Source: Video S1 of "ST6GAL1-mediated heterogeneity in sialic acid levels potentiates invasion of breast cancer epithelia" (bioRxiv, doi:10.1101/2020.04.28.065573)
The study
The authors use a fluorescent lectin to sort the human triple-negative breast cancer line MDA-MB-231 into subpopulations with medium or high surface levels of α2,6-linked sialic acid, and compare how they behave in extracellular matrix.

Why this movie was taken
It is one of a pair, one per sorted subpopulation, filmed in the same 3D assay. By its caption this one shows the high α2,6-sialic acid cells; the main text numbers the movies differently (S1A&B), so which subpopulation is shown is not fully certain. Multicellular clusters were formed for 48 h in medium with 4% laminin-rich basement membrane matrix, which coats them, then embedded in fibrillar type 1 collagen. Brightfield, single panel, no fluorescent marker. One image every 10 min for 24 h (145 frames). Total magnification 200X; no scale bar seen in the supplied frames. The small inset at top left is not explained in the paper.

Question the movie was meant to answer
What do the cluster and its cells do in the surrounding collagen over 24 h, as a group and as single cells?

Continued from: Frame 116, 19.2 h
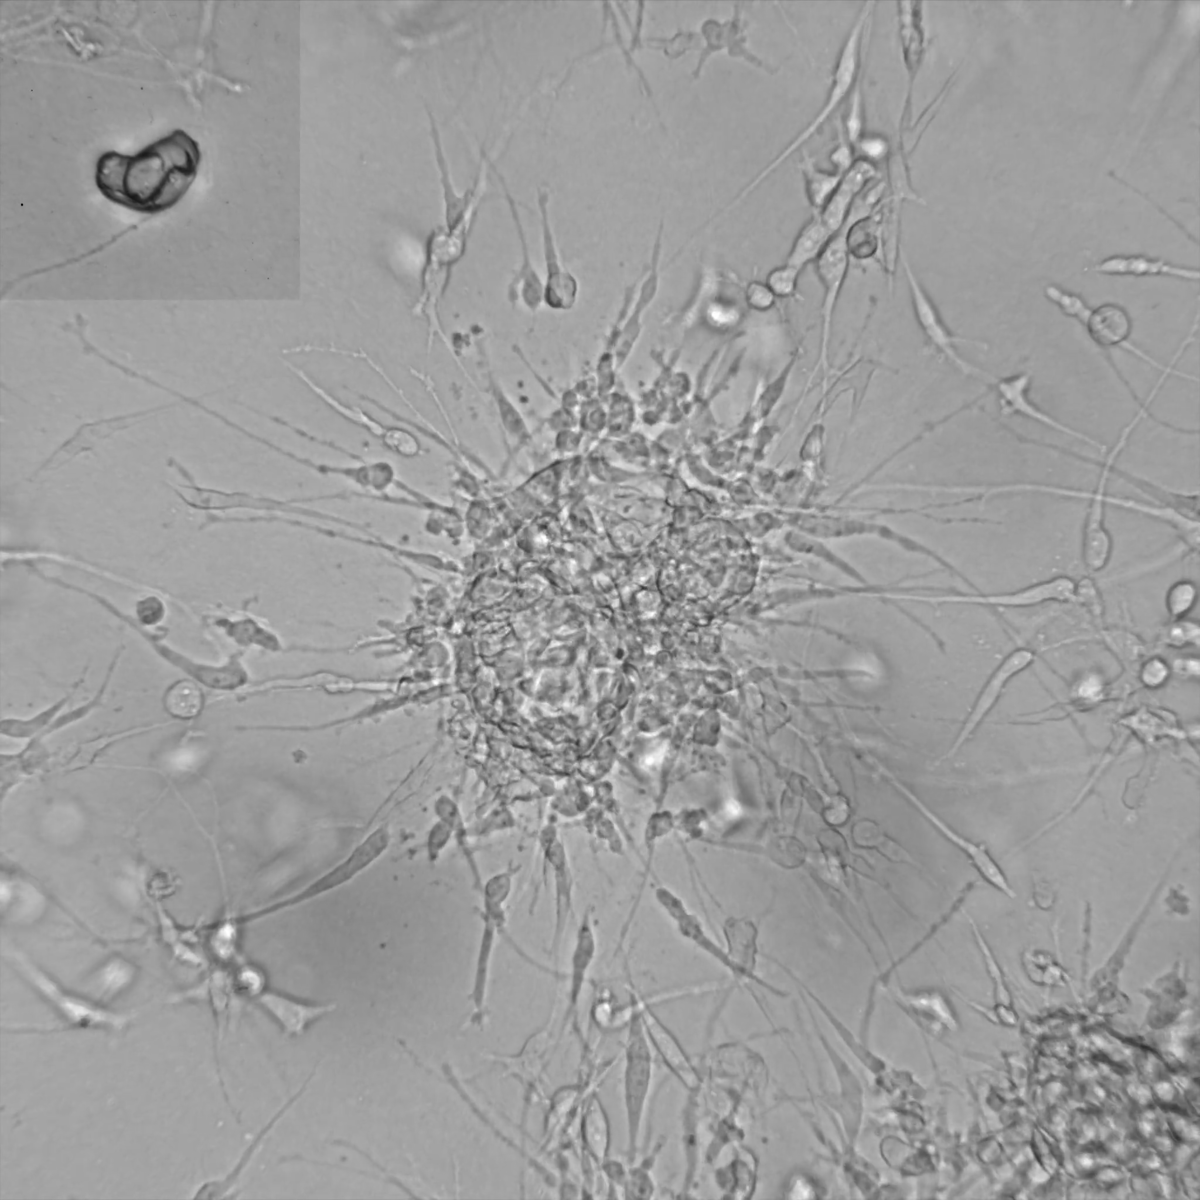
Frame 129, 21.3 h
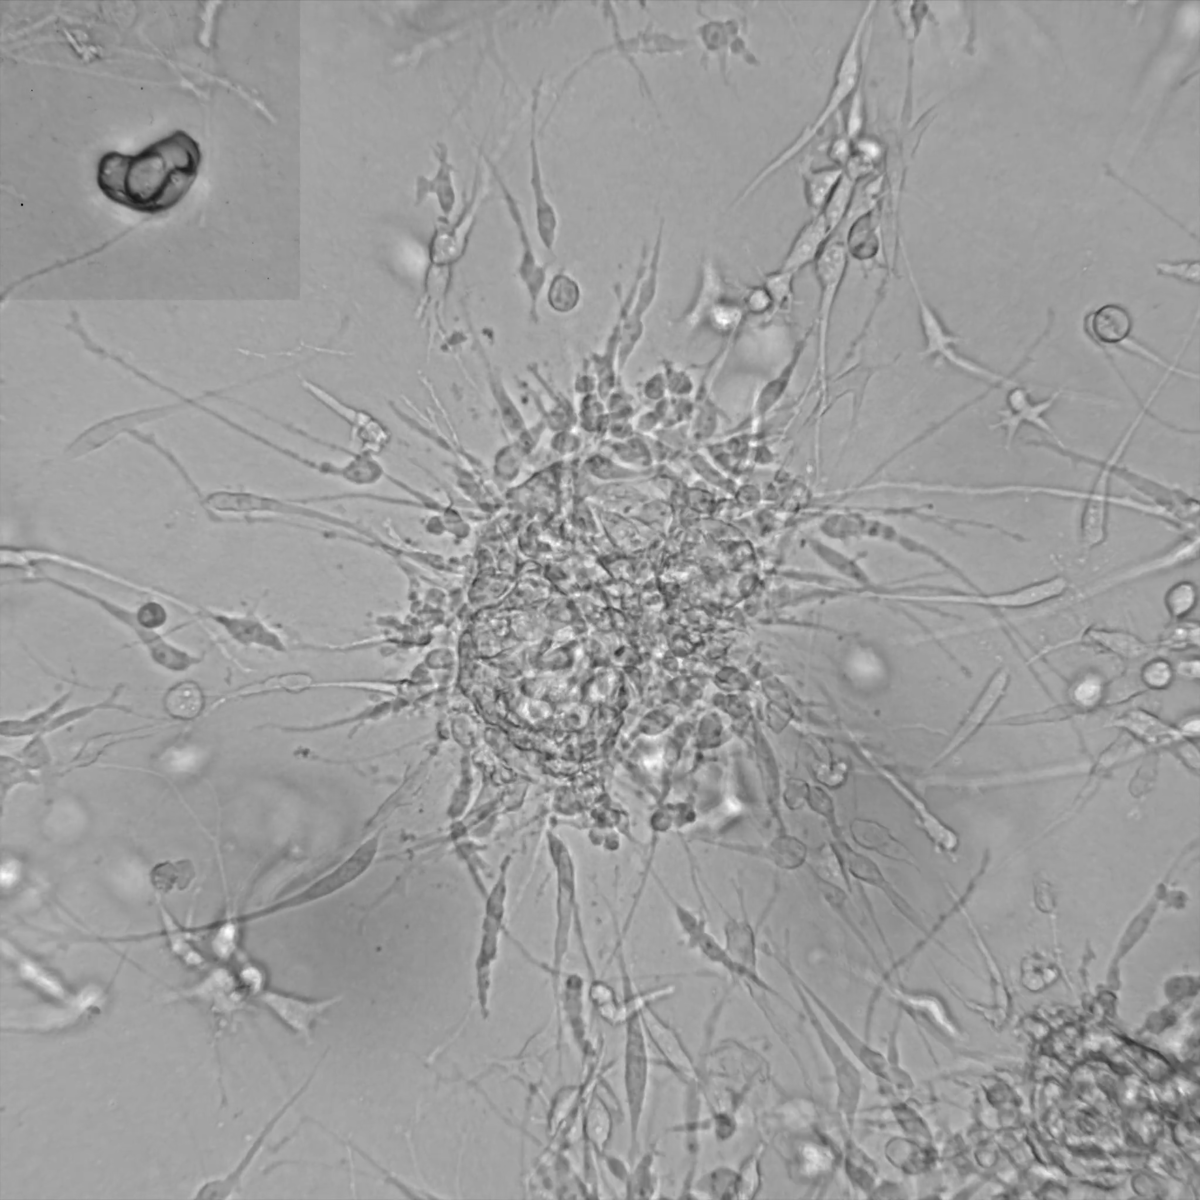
The cluster keeps shedding cells, but detached cells now diverge: some travel, some reverse, some bleb. Beyond the smaller lobe's tip, the pair I described now reads as three bodies. One draws into a spindle and moves outward along its long process by about 20.7-21.0 h, leaving a smooth round cell that probably overlapped it, although an unseen division is possible. Below the larger lobe, cell bodies slide farther along their processes, consistent with continued actomyosin pulling.

Other cells stop or go back. On the flank, the tethered teardrop makes no further headway, and an outlying spindle withdraws toward the cluster, probably as its front adhesions fail. The compact ragged flank cell re-spreads to a point, so its retraction was temporary. A smooth flank cell abruptly becomes a knot of blebs between 19.8 and 20.3 h and stays so; cortical blebbing or early apoptosis would both fit.

The larger lobe still holds a sharply bounded core while rounded cells loosen around it.

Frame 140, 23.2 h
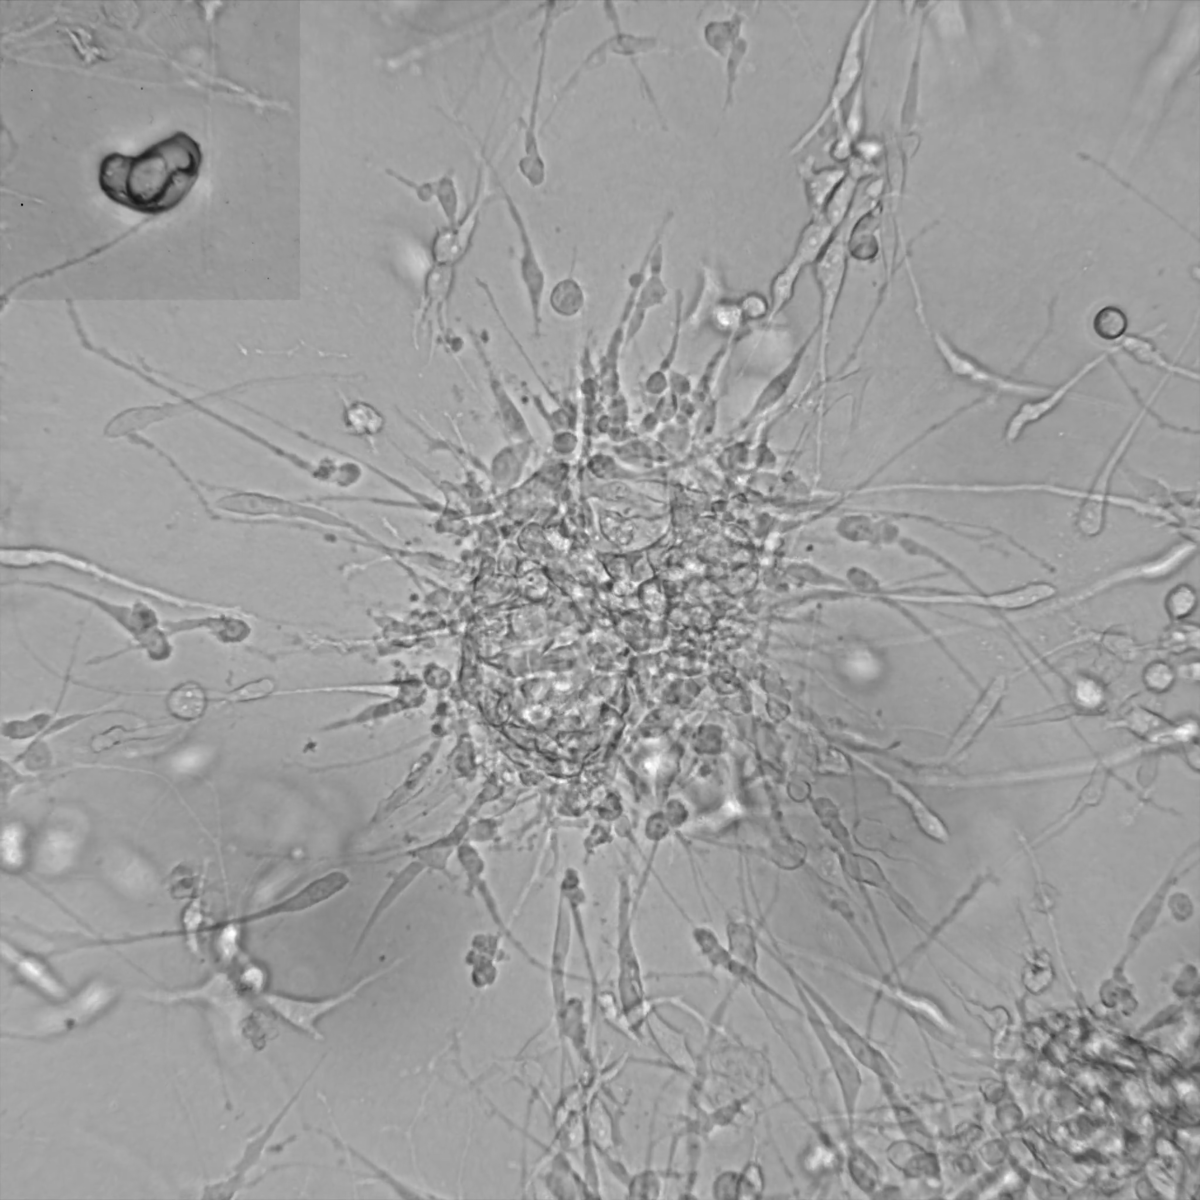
Release continues at the cluster's edge, with advancing cells letting go of their rears. Below the larger lobe, the large outward-pointing cell now has a blunt rear and clear matrix behind it, while a new spindle draws out from the border in its wake. The flank teardrop I described as stalled has also lost its visible tether, consistent with rear adhesion failure under myosin tension. Beyond the smaller lobe's tip, the outermost spindle moves on about a body length, and several cap bodies shift outward into the spike bases.

Cell shape remains plastic. A star-shaped single cell resolves into an elongated body, probably by settling on one dominant protrusion. The spindle below the larger lobe that freed its rear at about 15.5 h had stayed elongated; it shortens from about 22.0 h into a lobed clump. This is not the outlying cell that re-spread earlier, so reversible blebbing or death are both open for it.

A blebbed flank cell instead loses its process by about 22.0–22.5 h and stays an isolated granular ball, favouring death. The core still holds, its larger lobe's outer edge still close to where it was at the start.

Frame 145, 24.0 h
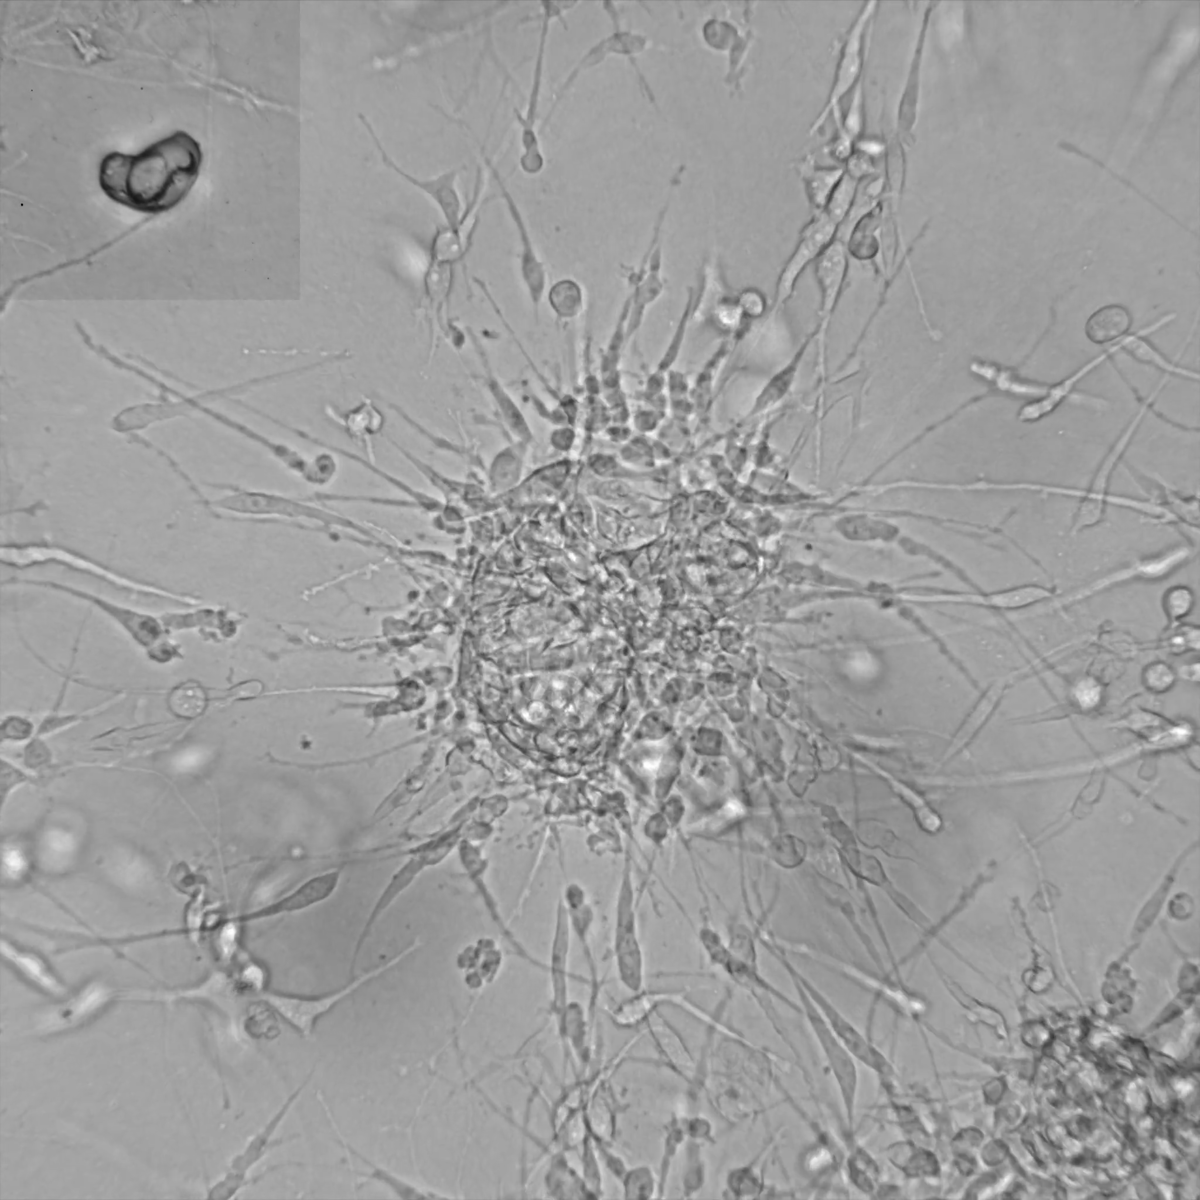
Dispersal continues to the end, mainly as single-cell exits around a persistent core. At the smaller lobe's tip, rounded cap cells line up more clearly in short files along the spike bases, and a leading process advances. Earlier protrusions probably provide shared tracks through the collagen, but these loosely spaced cells do not form a cohesive invading strand.

Outlying cells remain plastic. One upper cell broadens into a triangle and sends out a long process, while a cell beyond the cluster's flank abruptly withdraws its long arms by 24.0 h and shortens into a beaded body, probably as adhesions fail. A persistently round cell suddenly becomes larger, paler and oval between 23.5 and 23.7 h; spreading, swelling after membrane damage or early division could fit, but no cleavage appears.

The granular flank ball I favoured as dying now bears short processes, so that call was premature. Below the larger lobe, however, the lobed clump separates into a rosette of beads, making apoptosis more likely than reversible blebbing.

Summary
These breast cancer cells invade by a repeated cycle: they extend protrusions, hold some contacts with collagen, draw the body forward and release the rear. Actin, integrins, myosin and proteases probably drive this, but none is labelled. At 0.0 h the cluster was compact and two-lobed, with short spikes. Within 0.5 h cells were probing the collagen, and by 2.8 h they had fewer, longer, straighter processes. A body sat out along an arm of a small neighbouring group by about 3.2 h and broke its rear tether at 6.2–6.3 h, the first clear release. The main cluster followed: bodies filled process bases by 5.2 h, and the first convincing exit came by about 9.0 h. From 14.8 h several border cells released, and by 17.2 h the smaller lobe wore a loose cap of discrete cells. One probable division occurred at 17.3–17.5 h. Some detached cells retracted, turned back, blebbed, re-spread or fragmented. By 24.0 h many elongated cells surrounded a persistent, sharply bounded core, and cap cells lined up in short files along process bases.

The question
The cluster opens radially. Its border disperses mainly as individual mesenchymal-like cells, while the core persists and no cohesive strand forms. Single cells extend long processes, become spindles, move, reverse or stay round; a few probably die. The movie answers this descriptively with some confidence: 0.0 and 2.8 h show compactness and probing, 9.0–12.3 h show release, and 19.2 and 24.0 h show dispersal. It answers only partly overall, because cells overlap in projection, fine tethers may be missed and only a few cells were followed, without counts. It cannot show what α2,6-sialic acid does: the subpopulation is not fully certain. In the paired movie a rounder cluster goes through a similar sequence and spreads widely, but one field of each, with different starting clusters, does not make a comparison.

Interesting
1. A sharp boundary separates the core from loose outer cells, already visible around the larger lobe by about 7.5 h and clear at 17.2–24.0 h. Over much of its length it lies close to the cluster's outline at 0 h. It could be the original interface, held by retained laminin, or stronger inner adhesion; fairly sure of the boundary and its position, unsure of the cause. Laminin and collagen imaging, with laminin-blocking antibody or removal of the coat, would test this.

2. Some isolated cells stay round for most or all of the movie while neighbours become spindles. Sorting may leave variation in integrin activity, viability or cell-cycle state, or local collagen may differ. The difference is clear, its cause unknown. Viability, cell-cycle and collagen imaging could separate these, with lectin restaining of the cells.

3. Cells that look as if they are dying can recover. A clump beyond the smaller lobe's tip regained processes from about 15.8 h, and an outlying cell below the larger lobe went from rounded fragments at 17.2 h to an elongated body by 18.2–18.5 h. A different cell, shed from the border at about 15.5 h, instead collapsed from 22.0 h into a rosette of beads. Apparent collapse may thus be reversible blebbing or death. I am fairly sure of the re-spreading, though a hidden neighbour cannot be wholly excluded. Nuclear tracking with a caspase reporter, with and without myosin or ROCK inhibition, would test it.

